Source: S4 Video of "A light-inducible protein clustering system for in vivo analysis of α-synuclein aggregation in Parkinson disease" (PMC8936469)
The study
The authors build an optogenetic tool for studying α-synuclein, a protein linked to Parkinson disease. Human α-synuclein is fused to CRY2olig, a mutant plant photoreceptor that responds to blue light, and to the red fluorescent protein mCherry. The fusion is called LIPA-α-syn. They test it in cultured cells and in the mouse brain.

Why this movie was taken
It tests the spatial precision of the tool. Living HEK-293T cells transiently expressing LIPA-α-syn are filmed by confocal microscopy at 37°C. Blue light (488 nm, 15.5 µW/mm2) is given repeatedly only inside a circle 5 µm across. The circle is not drawn in the frames seen, so which cell and which spot were lit is unsure. Grey level should be mCherry, that is, where the fusion protein is (acquired at 555 nm). Single panel. The printed clock runs from 0:00:00 to 0:12:53 over 17 frames, about 48 s apart on average; the caption gives stimulation every 30 s followed by 5 s acquisition, the methods a frame every 2 min. Scale bar 10 µm.

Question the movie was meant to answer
Does the distribution of the mCherry-tagged protein change during local blue illumination, and if so when, where, and in which cells?

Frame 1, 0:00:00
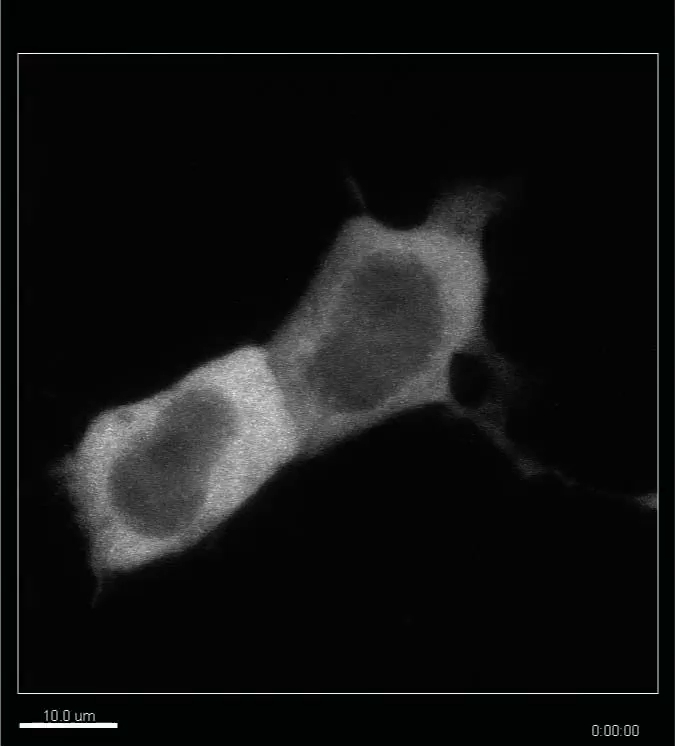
Two touching HEK-293T cells are holding LIPA-α-syn in a dispersed, apparently unclustered state: mCherry is smooth through both cytoplasms, with no bright puncta above the fine grain of the scan. Oligomers too small to resolve could still be present. Both nuclei are dimmer, as expected for a fusion of roughly 100 kDa that probably crosses nuclear pores slowly. The lower-left cell is brighter than its neighbour, most simply because transient transfection gave it more copies of the construct. A sharp step in signal at their contact shows that the two protein pools are separate.

In other work, blue light excites the flavin in CRY2 and exposes surfaces through which CRY2olig molecules self-associate, within seconds to minutes; in darkness the clusters slowly come apart. Here that switch would crowd α-synuclein together and might start its own aggregation.

The experiment asks how tightly a 5 µm lit spot confines this response. A soluble protein can diffuse across a cell in seconds, so activated molecules may cluster beyond the spot, and clusters should draw down the diffuse pool of the lit cell. The plasma membranes should keep that pool out of the neighbour, making it an internal control, although which cell is lit is not shown.

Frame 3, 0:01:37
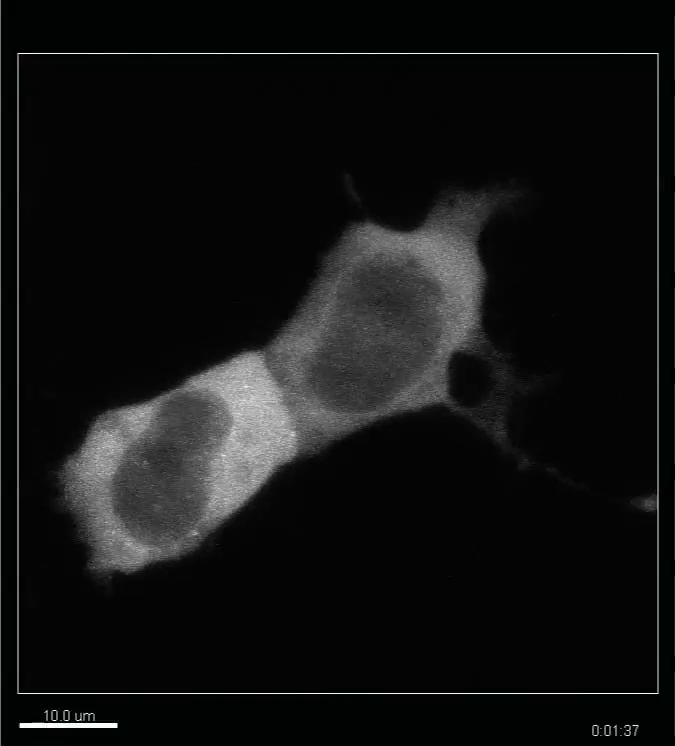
LIPA-α-syn is probably beginning to cluster in the brighter, lower-left cell. A disc drawn between these two times lies over this cell's cytoplasm, between the nucleus and the free edge. In the study's whole-field movies a disc of similar drawn size sits in an image corner merely to signal light on, so its size proves nothing, but its placement here probably marks the lit spot and makes the upper-right neighbour the unlit control.

By 1:37 a few tiny mCherry puncta stand out in the lit cell: most clearly beside the lower end of the nucleus, about 6 µm from the disc's centre, and more faintly near the cell contact and over the nucleus. The neighbour remains essentially smooth. The puncta lie outside the marked spot rather than filling it, so activated CRY2olig fusions probably diffuse away before joining into visible clusters, although scattered blue light could contribute.

The diffuse pool is not visibly depleted, so most of the protein is still dispersed or in unresolved oligomers. The puncta are few, and a slight change of focus could have revealed some of them; persistence and growth would confirm clustering. They do not yet show whether α-synuclein itself has aggregated.

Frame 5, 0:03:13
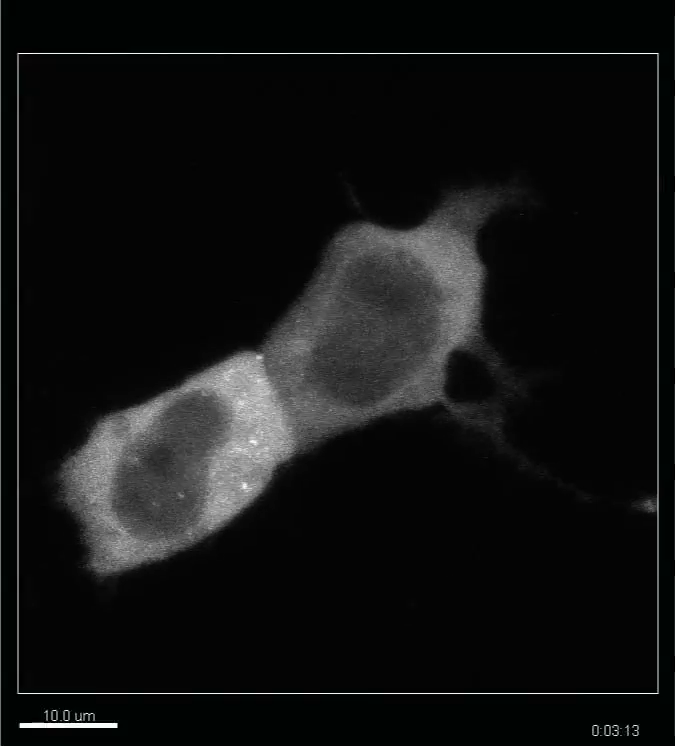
LIPA-α-syn is now clearly clustering in the lit cell. By 3:13, after another marked pulse at the same site, this cell holds brighter, more numerous mCherry puncta, while the unlit neighbour stays smooth. That strengthens the earlier tentative reading, because a focus shift alone would not readily explain brighter puncta in just one cell.

One of the brightest puncta lies within the lit spot. Another sits about 5 µm away toward the cell contact, with smaller ones farther along that side, including at the contact's upper corner. Activated CRY2olig probably spreads before its assemblies grow large enough to see. Earlier puncta cannot be matched confidently to these, so growth, fusion and movement remain unresolved.

Small puncta over the nucleus could be nuclear clusters, which CRY2olig readily forms at speckle-like sites (PMC5482817), or cytoplasmic ones above or below it. Most protein is still diffuse: the lit cell's cytoplasm is only about 3% dimmer than at 0:00 and the neighbour's is unchanged, so bleaching is slight. The neighbour's lower expression could slow its clustering, but in the study's whole-field movie dim cells also cluster within minutes, so it remains a useful control.

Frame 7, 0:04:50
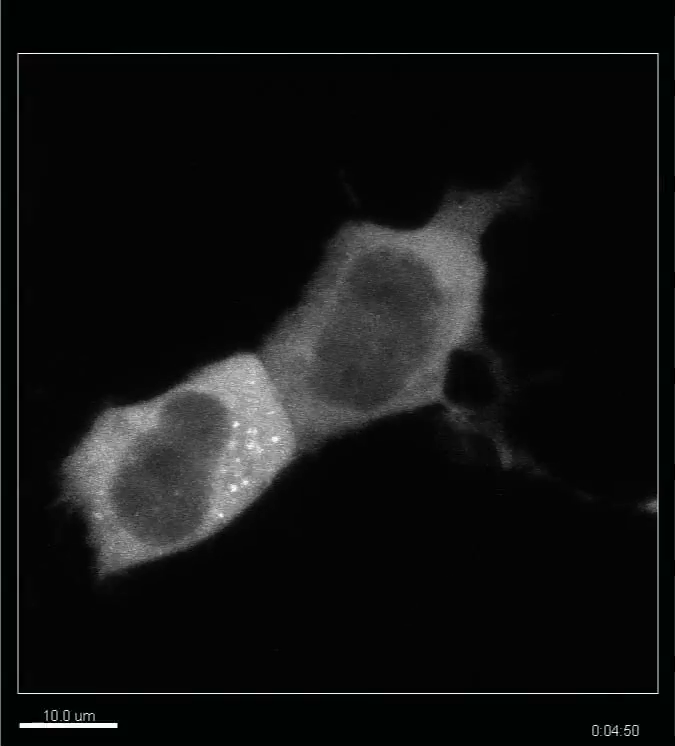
LIPA-α-syn clustering is accelerating and has become clearly one-sided within the lit cell. By 4:50, after another marked pulse at the same site, roughly a dozen mCherry puncta crowd the cytoplasm between the nucleus and the cell contact. Two bright ones lie in or near the lit spot, the densest group sits about 5 µm toward the contact, and cytoplasm beyond the nucleus has at most one or two faint puncta.

This suggests a gradient of activated CRY2olig: fusions probably spread a few micrometres, then join assemblies too large to diffuse freely, while the nucleus hinders spread to the far side. Drift of existing clusters could also contribute. Puncta over the nucleus and at the contact's upper corner have largely disappeared, but the nuclear outline has changed too, so a focus shift may explain their loss.

The neighbour stays essentially smooth. Substantial diffuse protein remains in the lit cell, available for further growth; whether α-synuclein itself now holds these clusters together is untested.

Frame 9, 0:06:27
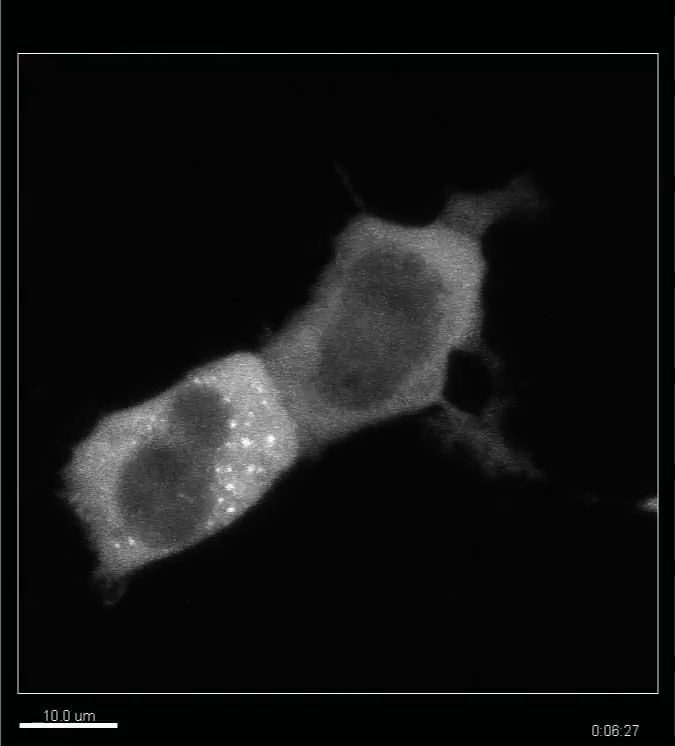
LIPA-α-syn clustering is now spreading around the nucleus of the lit cell while continuing on the lit side. By 6:27, after another pulse at the same spot, this cell has about twenty mCherry puncta, several of them larger and brighter than before. The largest still lie between the nucleus and the cell contact, but smaller ones now line the upper nuclear edge, and two sit near its lower-left end. The nucleus therefore does not confine the response, as the one-sided pattern at 4:50 might have suggested.

CRY2olig stays active for many minutes in the dark, so activated fusions probably accumulate with each pulse and reach clustering concentration later at a distance. Scattered light or cluster drift could also contribute. Near the contact, one large punctum now sits where several small ones were grouped, consistent with merging, though focus may differ.

The neighbour remains smooth, so clustering still stops at the cell boundary. The lit cell's diffuse pool is not clearly depleted.

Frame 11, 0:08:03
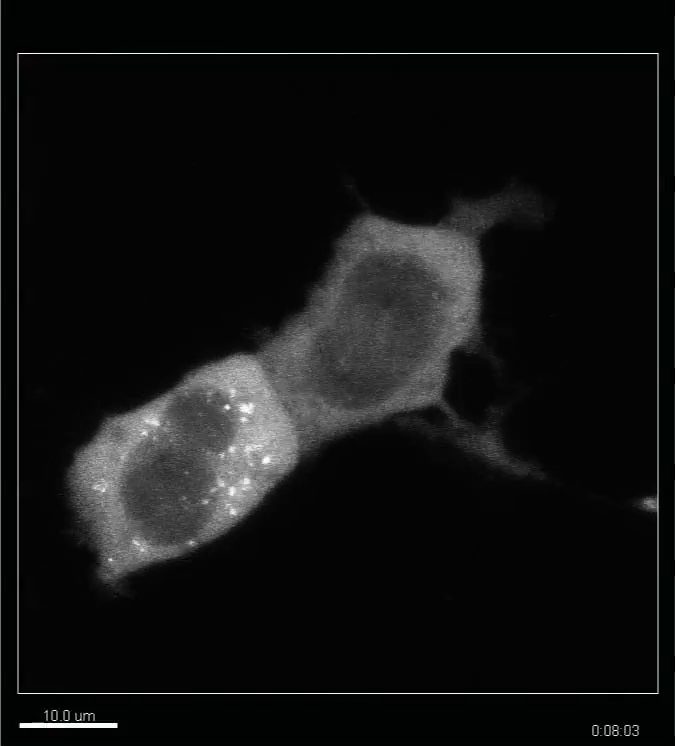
LIPA-α-syn clusters now occupy cytoplasm all around the nucleus of the lit cell, so the response is plainly cell-wide despite the confined light. By 8:03, after one more marked pulse at the same spot, mCherry clumps have become conspicuous along the upper-left nuclear edge and in the far cytoplasm, about 14 µm from the lit spot. A few weaker puncta already lay 12 to 14 µm away at 4:50 and 6:27, so the far side is filling in rather than being reached for the first time. Activated CRY2olig fusions spreading and accumulating between pulses would fit this, though small assemblies could also travel there.

Several assemblies now look like irregular groups of touching puncta, notably beside the nucleus toward the upper cell contact. Probably clusters are meeting and sticking without rounding into one droplet. In the study's whole-field movies, CRY2olig-mCherry alone clusters mainly in nuclei over such times, and the fusion lacking α-synuclein's NAC segment leaves the cytoplasm smooth. These cytoplasmic clusters therefore probably depend on α-synuclein, although their shape does not show its structure.

The neighbour has at most a few faint specks, too weak to call clusters; the cell boundary still largely contains the response. Abundant diffuse protein remains in the lit cell.

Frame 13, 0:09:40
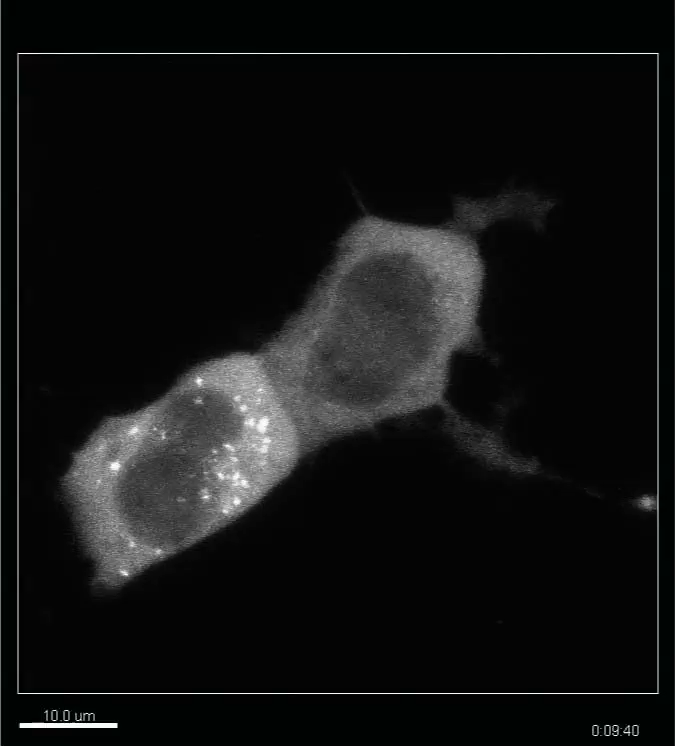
LIPA-α-syn clusters are still building up in the lit cell, and the response is now both cell-wide and graded. By 9:40, after another pulse at the same site, roughly thirty mCherry puncta are visible. Most crowd the cytoplasm from the lit spot up along the side facing the contact, while the far side holds only a scattered few. Repeated activation probably keeps the supply of sticky CRY2olig fusions highest near the spot, though this side also held somewhat more protein from the start.

On the far side of the nucleus, one compact, bright punctum now sits near where a looser group lay at 8:03, which could reflect compaction, though movement or focus could also explain it. Clusters elsewhere have changed position by micrometres, so individual ones cannot be traced securely.

The diffuse pool is now being drawn down: cytoplasm between the puncta is about 8% dimmer than at 0:00, while the neighbour's is unchanged. That favours recruitment into clusters over general bleaching, although focus or local bleaching by the blue light could contribute. Most protein remains dispersed. The neighbour's specks are still barely above noise; the strongest lies at its nuclear edge, too weak on its own to call a cluster.

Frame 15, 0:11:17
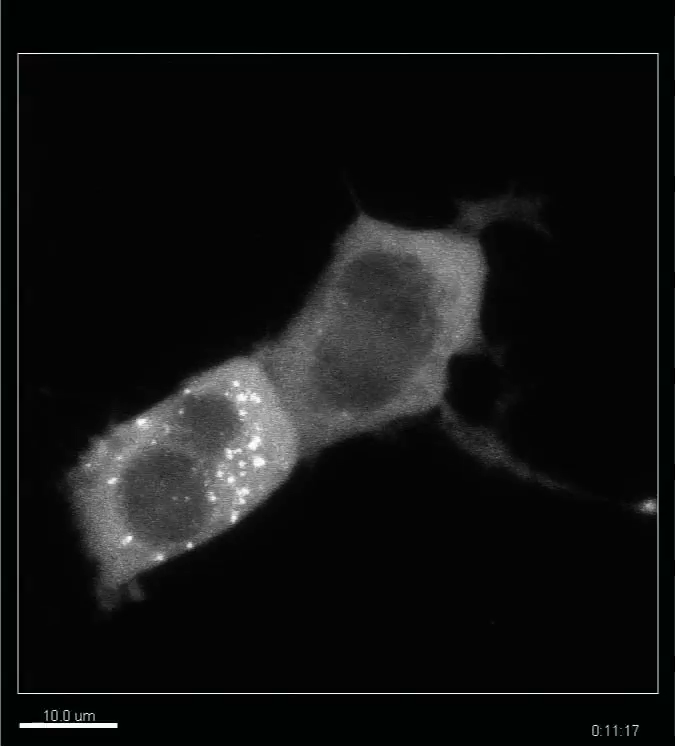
LIPA-α-syn clustering in the lit cell now seems to be consolidating more than spreading. After another pulse at the same spot, the mCherry puncta at 11:17 are hardly more numerous, but the signal held in them is roughly a quarter higher, and many near the lit side look compact and bright. Probably diffuse fusions are still joining existing clusters and neighbours are merging, but these micrometre-scale displacements prevent tracing. The gradient persists: most clusters lie between the lit spot and the cell contact, with others scattered along the far edges.

The nuclear profile, increasingly pinched since 4:50, has separated into two rounded parts with cytoplasm between them, so this cell has either a deeply lobed nucleus or two nuclei; the earlier single-barrier picture was too simple. The plane or cell shape has therefore shifted, which could also alter the cluster count. Two tiny puncta within the larger profile may be nuclear.

The neighbour still has only faint specks, but one at its nuclear edge sits where a speck lay at 9:40. It may be a first small cluster, perhaps from stray light, far weaker than those next door. The lit cell's diffuse pool remains substantial.

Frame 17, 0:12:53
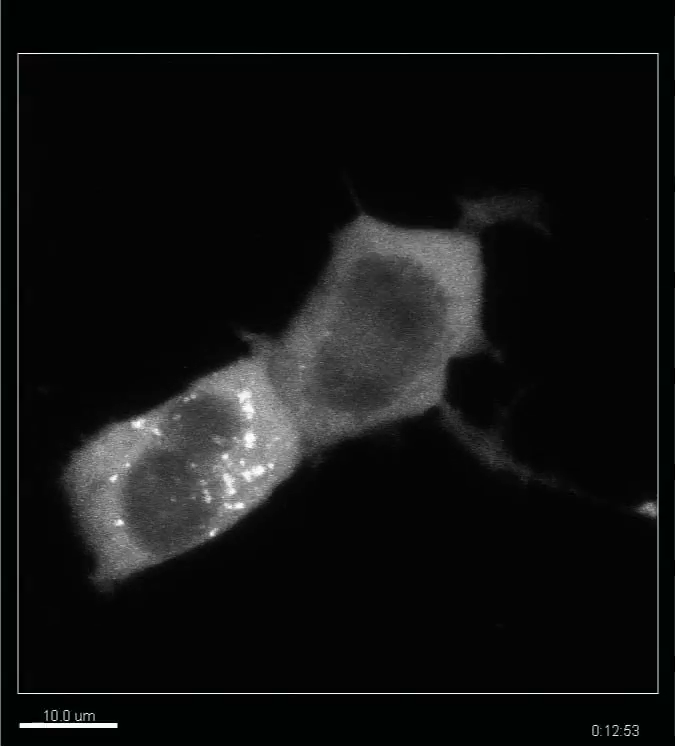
LIPA-α-syn clusters are probably joining into larger assemblies. After another pulse at the same spot, mCherry puncta that were mostly separate at 11:17 now form short chains and irregular clumps, both around the lit spot and beside the smaller nuclear profile toward the contact. The total signal in clusters has barely changed, so this looks like rearrangement more than new growth. They have not rounded up, which suggests sticking rather than liquid-like fusion, although overlap and focus could contribute. Fewer puncta line the lower edge, and the far side still holds only about a quarter of them, so the one-sided gradient persists.

The two nuclear profiles now look joined, which favours a lobed nucleus over two nuclei without proving it. The cell edges are still remodelling, which could also move clusters.

Over nearly 13 minutes, clustering has stayed almost entirely within the illuminated cell but not within the 5 µm spot. The neighbour keeps its faint punctum at the nuclear edge and has gained another in the cytoplasm facing the contact, perhaps a weak response to stray light; together they hold about 1% of the cluster signal next door. Substantial diffuse protein remains in the lit cell, and the internal structure of its α-synuclein is untested.

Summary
LIPA-α-syn is a soluble fusion whose CRY2olig part becomes sticky in blue light, so pulses at one spot supply activated molecules that can spread before they assemble. At 0:00 both cells hold it dispersed. A disc drawn between time points probably places the light in the brighter cell's cytoplasm, beside the nucleus. Faint mCherry puncta appear in that cell by 1:37 and are clear by 3:13. By 4:50 they crowd the side between nucleus and cell contact, with one or two weak ones already about 14 µm away. They line the nucleus's upper edge and lower-left end by 6:27 and become conspicuous in the far cytoplasm by 8:03, yet remain densest on the lit side. Their number levels off near thirty from 9:40, while the signal they hold rises until 11:17; by 12:53 many form chains and irregular clumps, probably by sticking together. The neighbour stays almost smooth, with one or two faint puncta late. Probably activated fusions diffuse within one cell, membranes stop them, and repeated pulses maintain the gradient. Most protein remains diffuse.

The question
Yes, the protein's distribution changes: it goes from smooth at 0:00 to punctate, tentatively by 1:37 and clearly by 3:13, almost only in the illuminated cell. The 4:50 and 6:27 frames show the lit-side bias and then the spread; 9:40 and 12:53 show clusters well beyond the 5 µm spot, while the neighbour's faint puncta hold about 1% as much cluster signal. The movie answers when, where and in which cell clearly, for this pair. It supports cell-level precision, not confinement to the spot. The causal answer is partial: there is one lit cell and no unlit period. The neighbour expresses less, but in the study's whole-field movie dim cells also cluster within minutes, so expression alone is an unlikely explanation. Other whole-field movies show that CRY2olig-mCherry alone clusters mainly in nuclei over such times, and that the fusion lacking the NAC segment leaves the cytoplasm smooth. The cytoplasmic clusters therefore probably need α-synuclein; its structure within them is not tested here.

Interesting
1. The lit cell's diffuse cytoplasm dims by about 8% by 9:40 and then holds, while the neighbour's does not change. Clusters are probably draining the soluble pool. Confidence is moderate, since local blue-light bleaching or focus could contribute. Volume imaging of total and diffuse mCherry, with a non-clustering fusion under the same spot, would test this.

2. Clusters meet in chains without rounding (8:03, 12:53), suggesting solid or gel-like assemblies. I am moderately sure of the shape, not of the material. FRAP, faster imaging and dark recovery would test it, and conformation-sensitive probes would separate cross-linked α-synuclein from a true amyloid-like aggregate.

3. Clusters line the nucleus, mostly in the cytoplasm, and persist on one side. Besides the activation gradient, the slightly larger protein pool there, organelles or microtubule transport might gather them. Confidence is low. Moving the spot to the other side, labelling membranes and depolymerising microtubules would distinguish these possibilities.

